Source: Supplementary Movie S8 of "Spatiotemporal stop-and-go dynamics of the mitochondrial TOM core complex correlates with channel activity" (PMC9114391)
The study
The authors purify the TOM core complex, the mitochondrial protein import pore, from the fungus Neurospora crassa, put it into artificial lipid bilayers (droplet on agarose hydrogel), and follow the position and ion flux of single molecules. No cells are filmed.

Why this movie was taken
It is a control. The agarose carries Ni-NTA, which can bind the histidine tag on the Tom22 subunit; 300 mM imidazole, which competes for that binding, is present. Left panel: TIRF image, 488 nm excitation. The dye Fluo-8 lights up where calcium passes through a pore, so a bright spot marks a complex and its brightness reports calcium flux. The proteins themselves are not labelled. Boxes appear to mark tracked spots. Right panel: their accumulated tracks. In the paper's figures green, yellow and red mean high, intermediate and low flux; the same code is presumably used here. Recorded at 47.5 frames per second for 1 min; the printed clock appears to read seconds:hundredths, 00:06 to 60:00. Scale bar 5 µm.

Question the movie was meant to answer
How do position and brightness of single complexes behave over time on Ni-NTA agarose when imidazole is present?

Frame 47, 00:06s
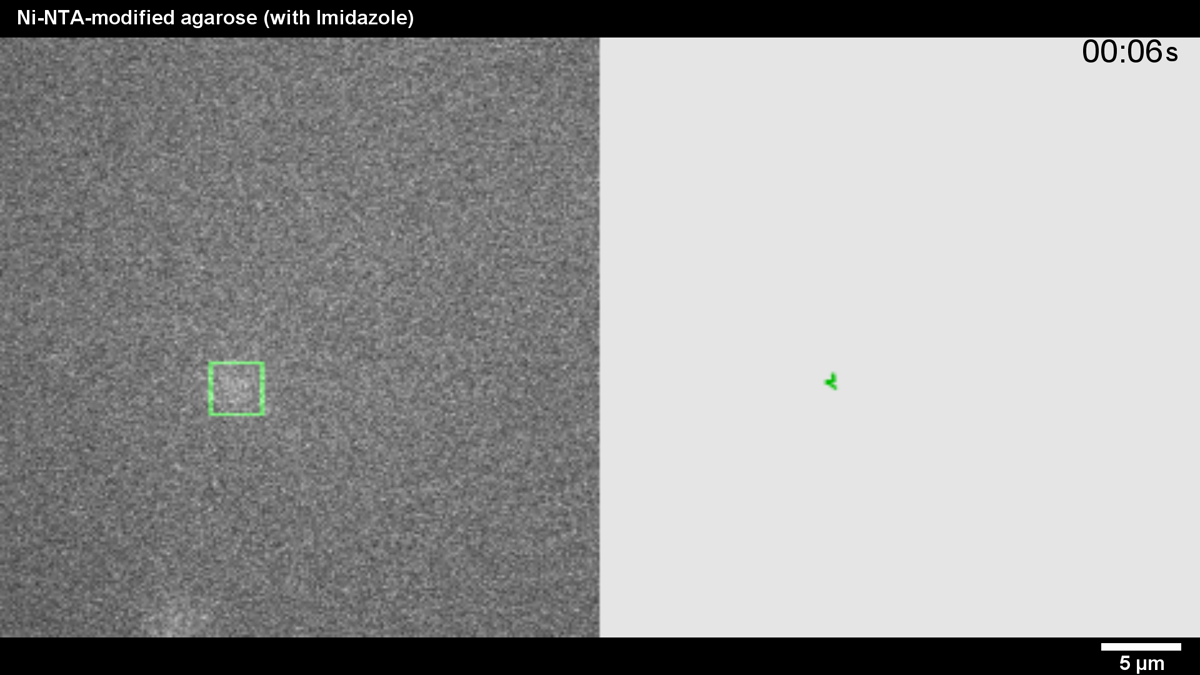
A single TOM core complex is probably sitting in the bilayer with its pores open, passing calcium into the Fluo-8 side. In the fungus, this complex lies in the outer mitochondrial membrane. Two Tom40 β-barrels form the import pores for precursor proteins, Tom22 helices sit between them, and the small subunits Tom5, Tom6 and Tom7 surround them. Here no precursor is needed for detection: calcium flows through the pore, and Fluo-8 glows where it emerges.

The experiment asks whether movement and flux are connected. Ni-NTA on the agarose could tether the complex through the histidine tag on Tom22, but 300 mM imidazole should occupy the nickel sites and leave the complex free to diffuse.

At about 0.1 s one faint, diffuse spot is tracked and coded as high flux, which in this assay is read as both Tom40 pores open (PMC12648644). The spot is far wider than a protein because it shows a cloud of calcium-bound dye. Its track already bends over roughly half a micrometre, which hints at lateral diffusion, although position error on so dim a spot could contribute. A second, untracked glow at the edge of the field may be another complex. Whether flux is stable cannot be judged yet, and non-conducting complexes would be invisible.

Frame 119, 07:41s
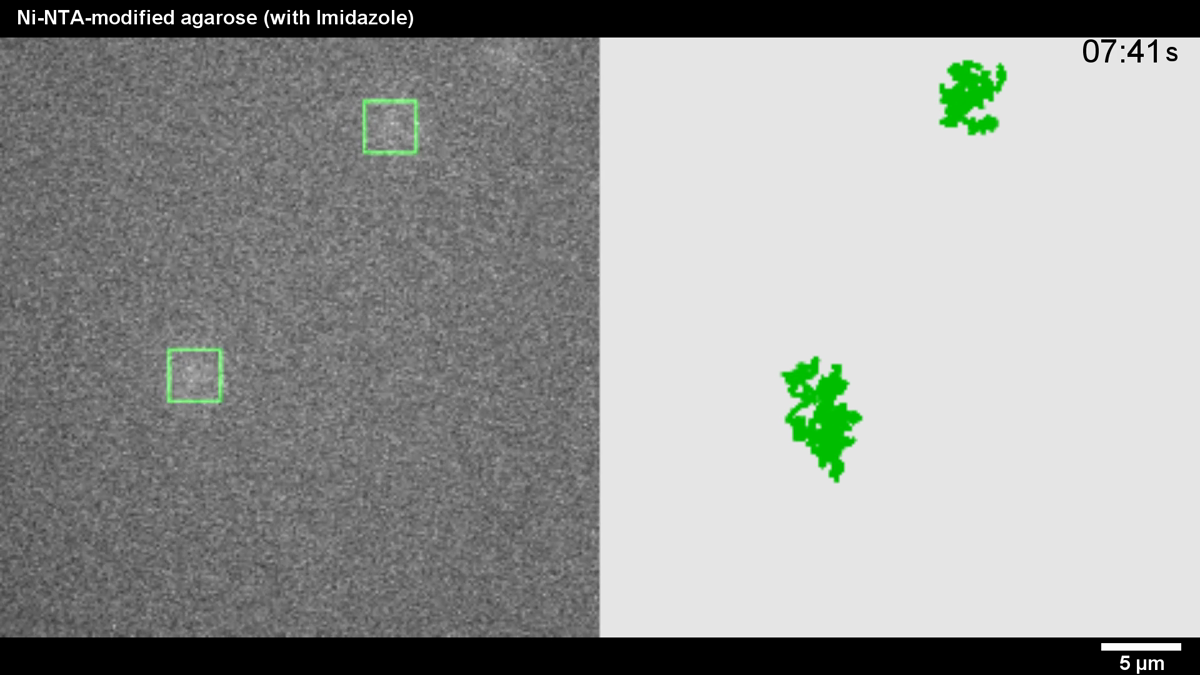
TOM core complexes are moving freely through the bilayer while they keep conducting calcium. The first complex wandered over an area about 4 by 7 µm in roughly 7.5 s, doubling back and crossing its own path, so the position error I raised earlier cannot explain its motion. A second complex, tracked from about 1.6 s, has explored about 4 µm. The two do not share one direction, which argues against bulk membrane flow and for Brownian diffusion, at about 1 µm²/s for each.

Both tracks are coded high flux throughout, so presumably both Tom40 pores of each complex stay open while it moves. Neither complex shows a lasting stop, as expected if imidazole keeps Tom22's histidine tag off the nickel. Without stops, though, the link between movement and flux is not yet tested.

The second complex loses its box from about 3.1 to 4.1 s, but its glow stays visible at the field's edge, where a whole box no longer fits. It therefore probably went on conducting while tracking paused.

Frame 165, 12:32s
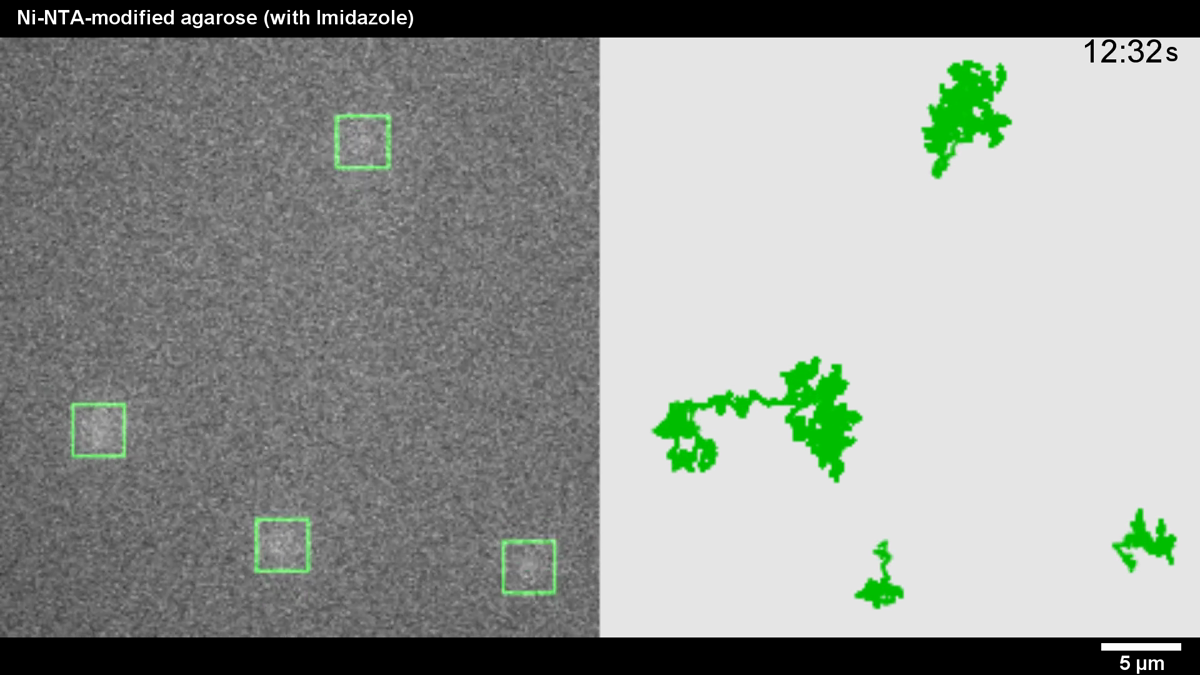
Four complexes now diffuse in view and none pauses, while two dim for an instant. The first complex covers about 7 µm in 1.5 s, then turns back and loops within about 4 µm. The second ends up less than 1 µm from where it was over the same 1.5 s, so bulk membrane flow is unlikely to have carried the first. Over this interval their displacements imply about 2.6 and 1.1 µm²/s. Chance runs like the first one are part of Brownian motion, so a real difference in mobility is not shown.

The first complex's Fluo-8 glow drops to about half at 8.5 s, and the second's to about 40% at 10.7 s. Each lasts well under half a second, and the neighbouring spot keeps its brightness. A brief closure of one Tom40 pore would look like this, though the tracks stay coded high flux and noise cannot be ruled out. Both complexes were moving just before and after, so no lasting arrest accompanies the dips.

The two new complexes probably diffused in from neighbouring membrane, since each follows an untracked glow at an adjacent edge just before its first box, at about 10.7 and 11.1 s. Their appearance therefore need not mean fresh insertion or pore opening. The continued movement fits imidazole blocking tethering through Tom22.

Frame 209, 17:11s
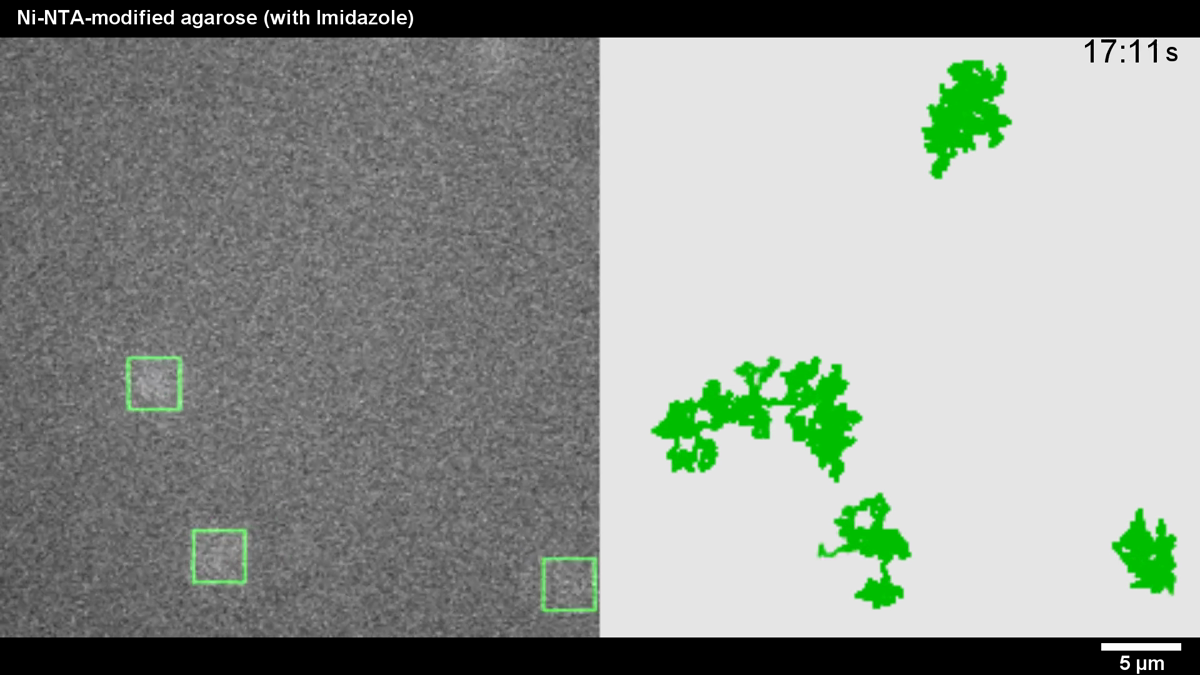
The complexes are still diffusing and conducting, and the first reverses its earlier long run. It drifts back over that path and ends about 4.5 µm from its start roughly 5 s before. Retracing its route weighs against flow or directed transport. The complex below it covers a similar net distance, with a quick 2 µm shift near the end. Their displacements imply about 2 and 1 µm²/s, a difference that chance alone could produce over so few seconds.

The second complex wanders to the field's edge and loses its box after 15.1 s, but a glow persists there beside another untracked one, so tracking ended before calcium flux did. Two glows remain until about 17.0 s, one of them partly outside the field, and by 17.2 s only one is visible. The missing complex therefore most likely left rather than closed.

The complex at the side edge glows unboxed at 15.3 s, shows nothing in its box at 15.5 s, and a glow is back at the edge 0.2 s later. It may have slipped out of view, been misplaced by tracking or closed for an instant. All plotted tracks remain coded high flux, with no lasting stop, consistent with imidazole preventing Tom22 tethering.

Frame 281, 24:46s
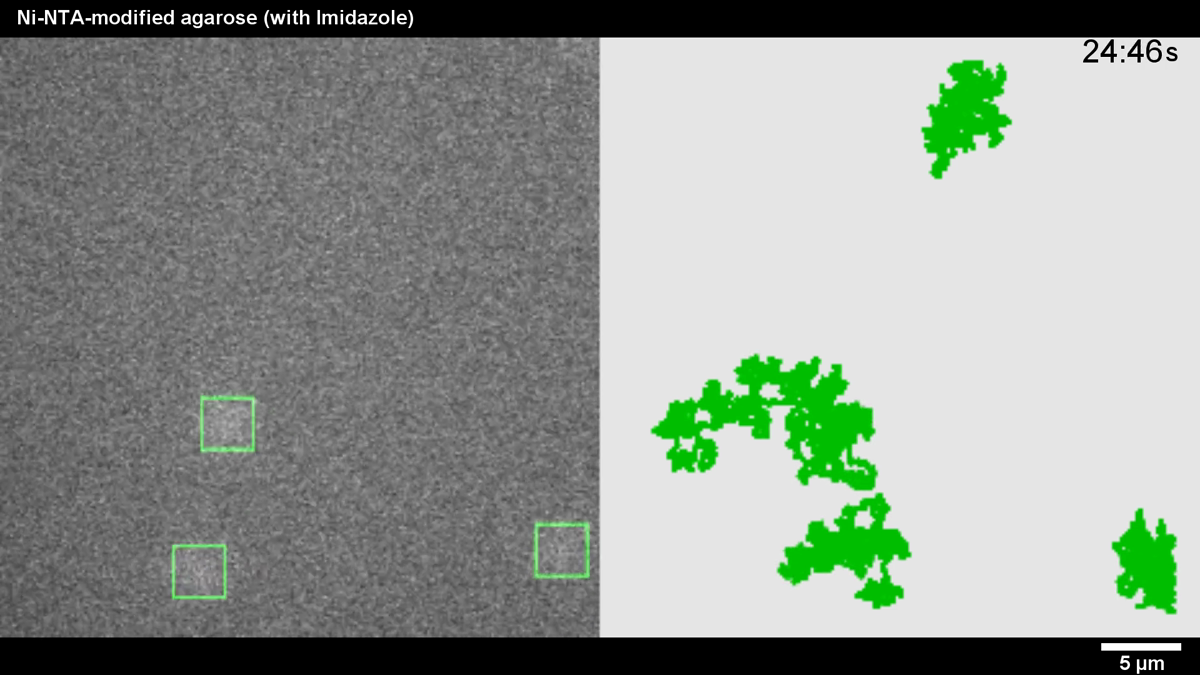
The three tracked TOM core complexes keep diffusing without their flux leaving the high class. The first moves toward the lower complex for nearly 4 s, then turns away. The pair close from about 13.5 µm at 17.8 s to 4 µm at 20.6 s and separate to about 9.5 µm, with no sign of pairing. Both keep their brightness as they pass. Their displacements imply about 1.9 and 1.1 µm²/s.

The complex near the side edge wanders over about 3 by 5 µm and never settles, so nothing suggests even weak trapping through Tom22. It repeatedly loses its box where it brushes the field's edge, so the spots either side of a gap may not be the same molecule. Its Fluo-8 glow is only about two thirds as bright as the other two, yet it is still coded high flux. Weaker lighting near the edge could explain this, although a single open Tom40 pore cannot be excluded.

The second complex's track stays frozen. Untracked glows return several times to the edge where it was lost, for example at 22 s, and could be that complex or another.

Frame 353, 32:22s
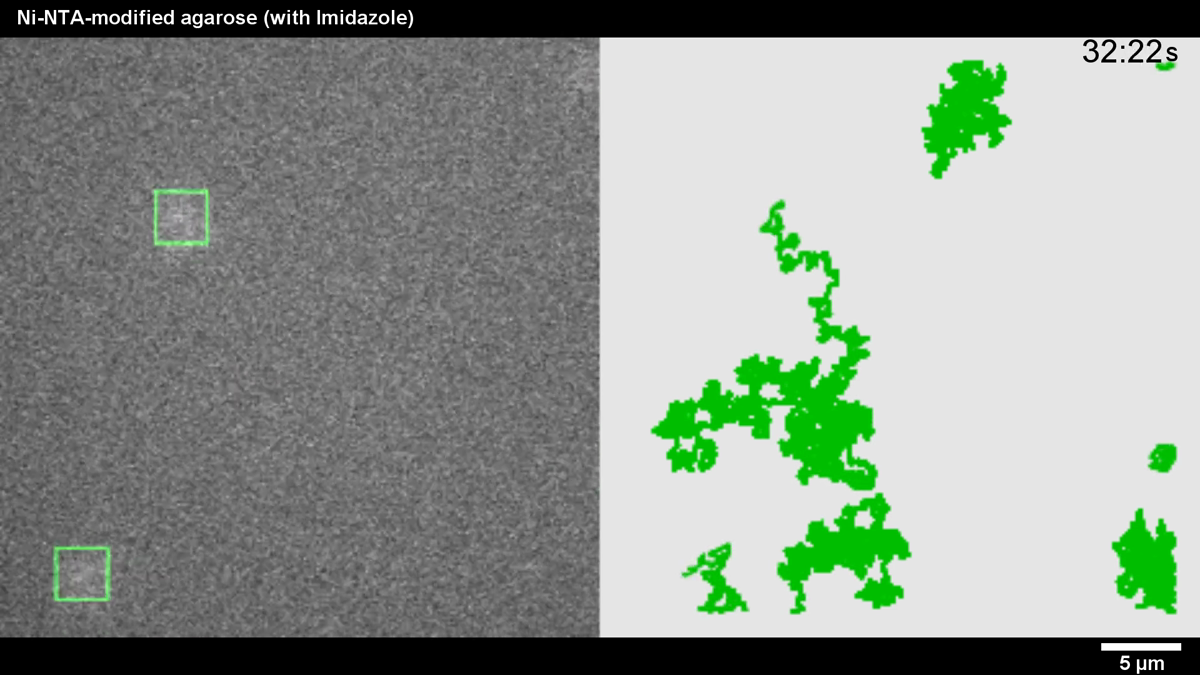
The longest-tracked TOM core complex leaves its old territory and diffuses into fresh membrane without losing flux. From about 27 to 32 s it travels roughly 13 µm net, with two fast stretches of 5 to 6 µm in about 1.3 s each. Its thin new track barely revisits itself. Its displacements imply about 2.5 µm²/s for this stretch, more than in the first seconds. That is still within what chance allows in so short a time, and since a lower complex also shifts partly the same way at the end, local membrane flow could contribute.

The earlier lower complex reaches the field's edge by 25.4 s, where an untracked glow suggests departure rather than closure. A complex tracked near there from about 30 s may be it returning or another. The side-edge complex loses its box at the same time, with a glow again left at the edge, and two short tracks appear later along the edges. All tracks remain high flux and the well-followed complex never stops, consistent with imidazole keeping Tom22 off the nickel.

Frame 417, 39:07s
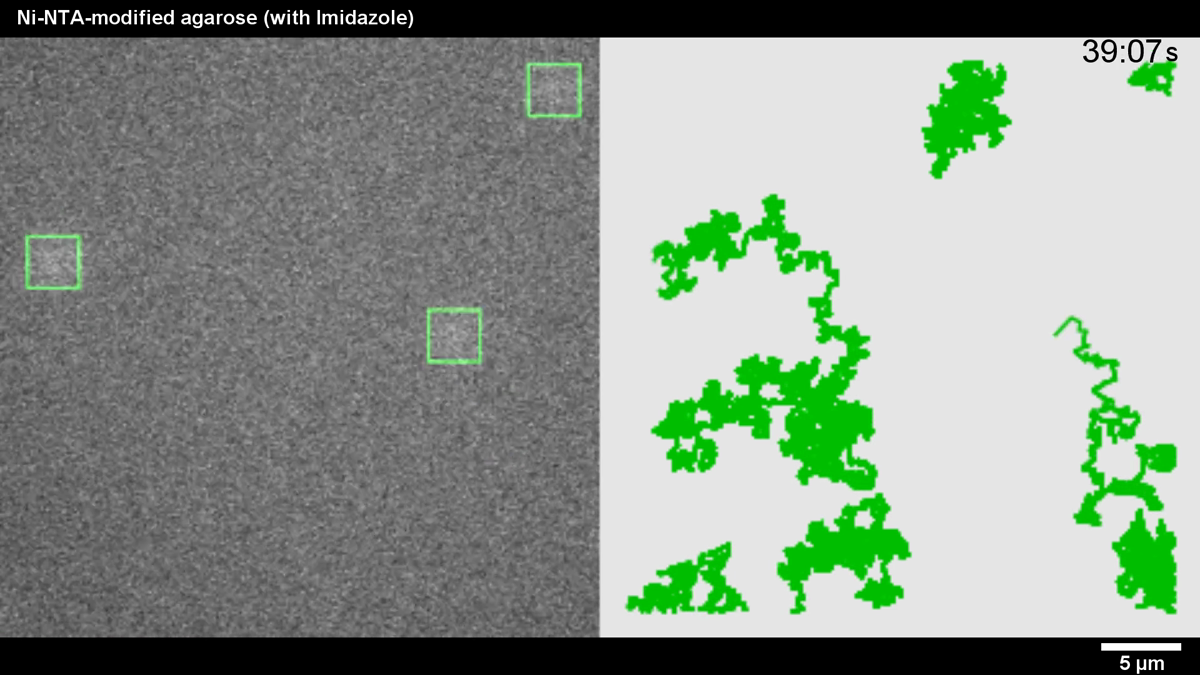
TOM core complexes keep diffusing with their Tom40 pores conducting, but over these few seconds one covers more ground than the rest. The complex that entered from the side edge roams below its entry point, then heads back past it, covering about 7.5 µm in the last 1.4 s. Its displacements imply about 3.3 µm²/s, raised by that last run, against about 1.6 for the longest-tracked complex. Its continuous, thin track makes a switch between two molecules less likely, and chance could explain much of the difference.

The longest-tracked complex stays within about 2.5 µm from 34.5 to 37 s, still at high flux, then shifts over 4 µm in under a second, so it was not lastingly anchored. Meanwhile the side complex moved independently, even the opposite way sideways, which weakens the membrane flow I suggested earlier.

The lower complex loses its box near the field's corner after 36.2 s, but a bright glow lingers at that corner, so it drifted out of view while still conducting. With no tethered complex, whether halting lowers flux remains untested.

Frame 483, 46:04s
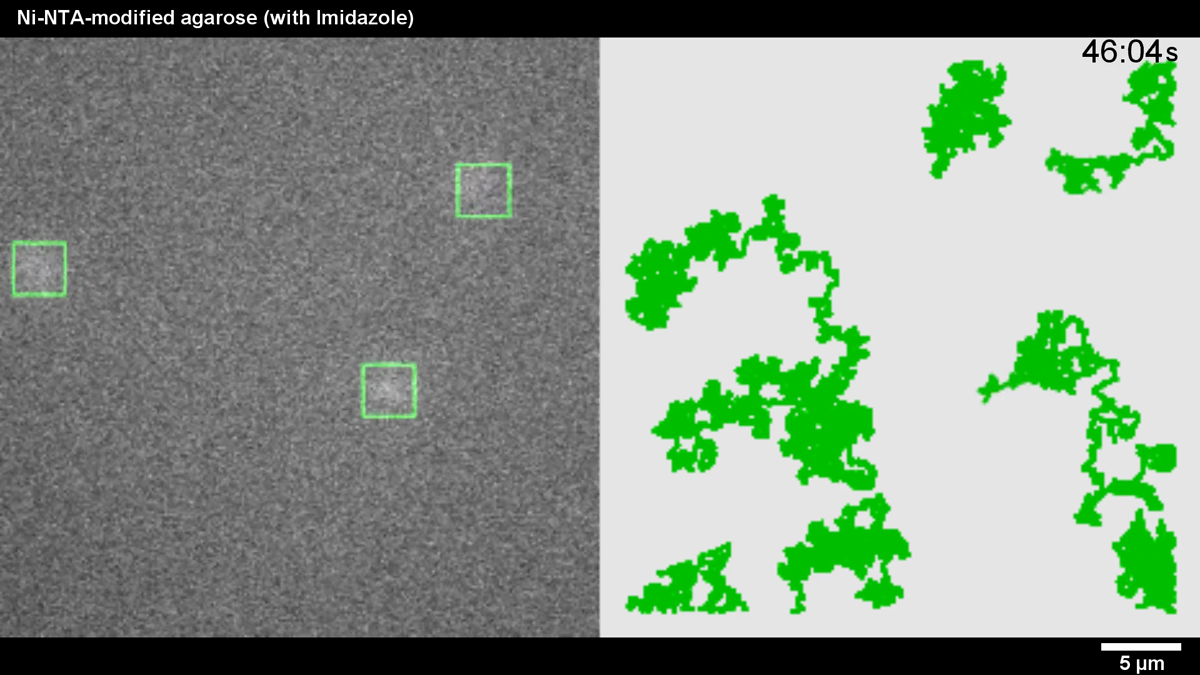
The three TOM core complexes keep diffusing with high flux, and the fast one no longer stands out. It roams around the end of its earlier run at about 1.3 µm²/s instead of 3.3. That earlier burst was therefore probably chance, not a lasting property of that complex.

The upper complex now makes the longest move, leaving the side edge and covering nearly 6 µm between about 42.5 and 43.8 s while the longest-tracked complex shifts the opposite way, again arguing against shared membrane flow. The upper complex is then in almost the same place 1.3 s later, but its track has thickened and spread, so it wandered and returned without anchoring.

The longest-tracked complex stays within about 3 by 5 µm, at about 1 µm²/s. It keeps shifting throughout, so this looks like local revisiting, not Tom22 tethering. High flux thus accompanies both slow and fast stretches, but no true halt has tested the link.

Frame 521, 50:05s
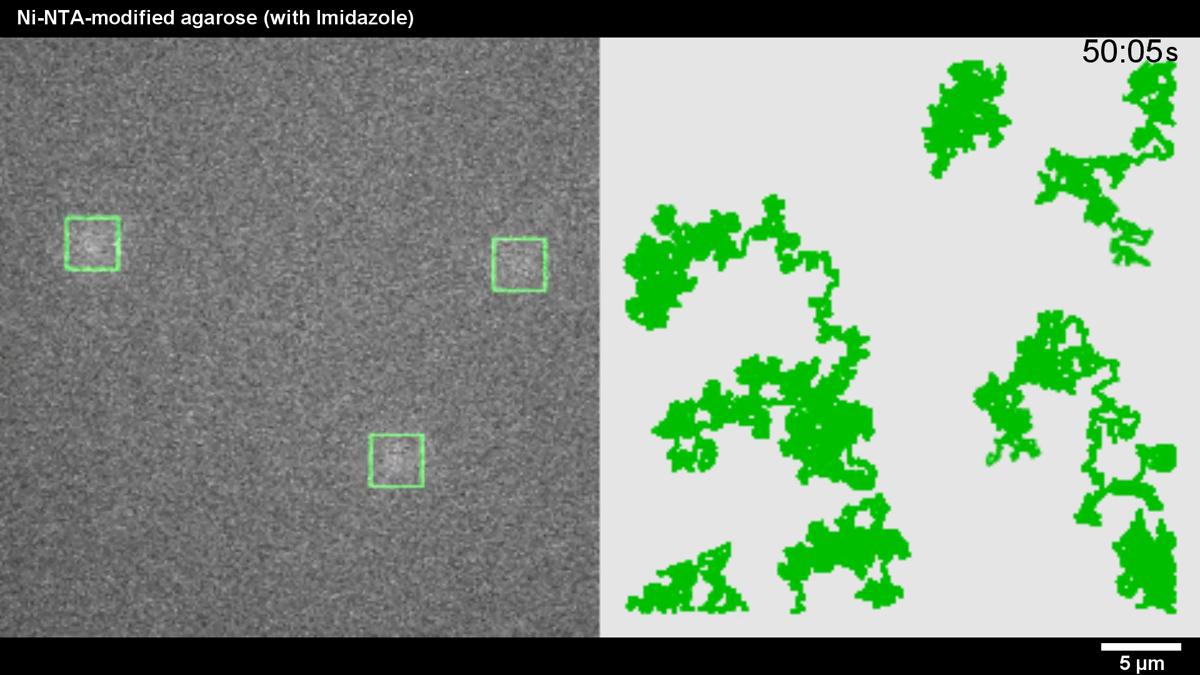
The three TOM core complexes keep diffusing in the high-flux class, with one moment when all step together. From 46 to 50 s they move about 4 to 5 µm net each, and their displacements imply roughly 0.7 to 1.8 µm²/s. Between about 48.0 and 48.8 s, the upper and lower complexes shift by less than 1 µm while the longest-tracked one moves about 2.5 µm, so their motion is then largely independent. From 48.8 to 49.5 s, all three step in nearly the same direction by about 1 to 3 µm, then diverge sideways. Three independently diffusing molecules would often line up like this at some point, so chance is a sufficient explanation. A short-lived flow in the membrane is possible, but nothing else supports it.

The longest-tracked complex probably kept conducting when it briefly lost its box between 46.3 and 46.7 s, since a clear glow remained at the field's edge, where a whole box does not fit. That supports tracking loss over pore closure. No complex anchors, so the effect of halting on flux remains untested.

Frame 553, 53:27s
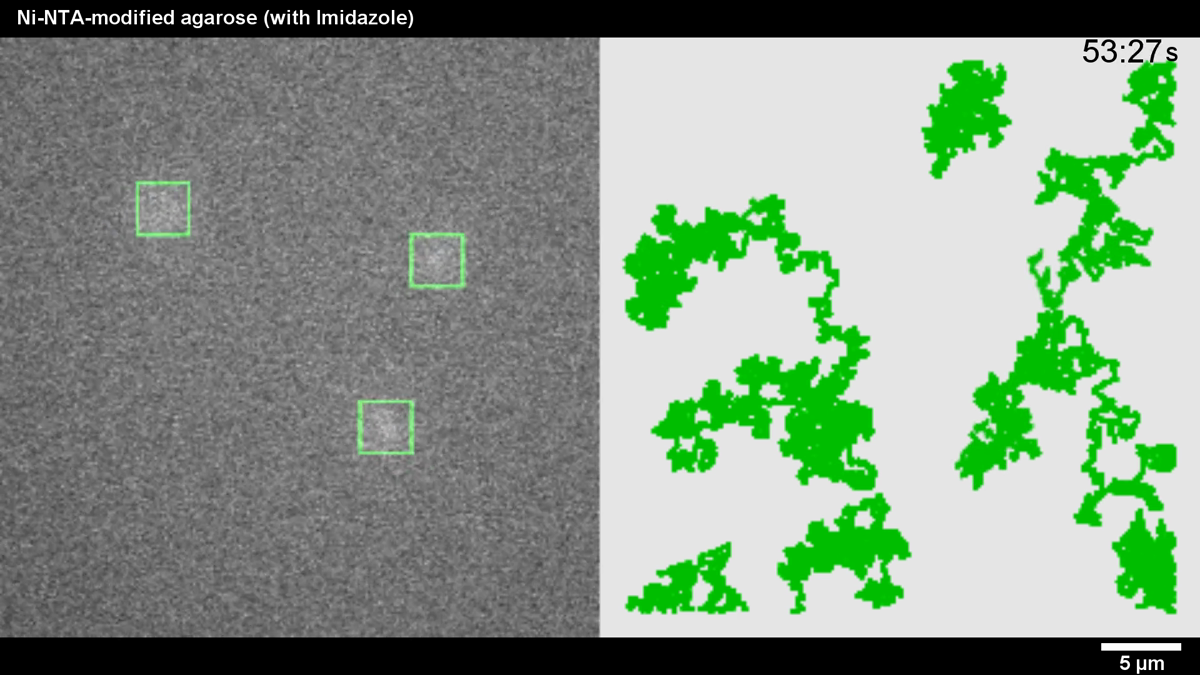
The three TOM core complexes go back to diffusing independently with their Tom40 pores conducting, and the brief shared step I noted last time does not continue. The longest-tracked complex moves back from the edge over its own earlier path while the upper one heads the opposite way sideways, each about 5 µm net. The lower one shifts only about 2 µm. Their displacements imply roughly 1.1, 1.7 and 0.7 µm²/s, so the coordinated step near 49 s was probably chance or very short-lived.

The upper complex stays within about 1.5 µm from 51.3 to 52.2 s, then jumps nearly 4 µm in under a second, bringing its track to membrane the lower complex visited earlier. The two close from nearly 16 to about 10 µm, still far apart and with no sign of pairing. High flux continues through the slow spell as well as the jump, so slowing this brief does not visibly close the pores. It was not a true Tom22-tethered halt, which imidazole probably prevents.

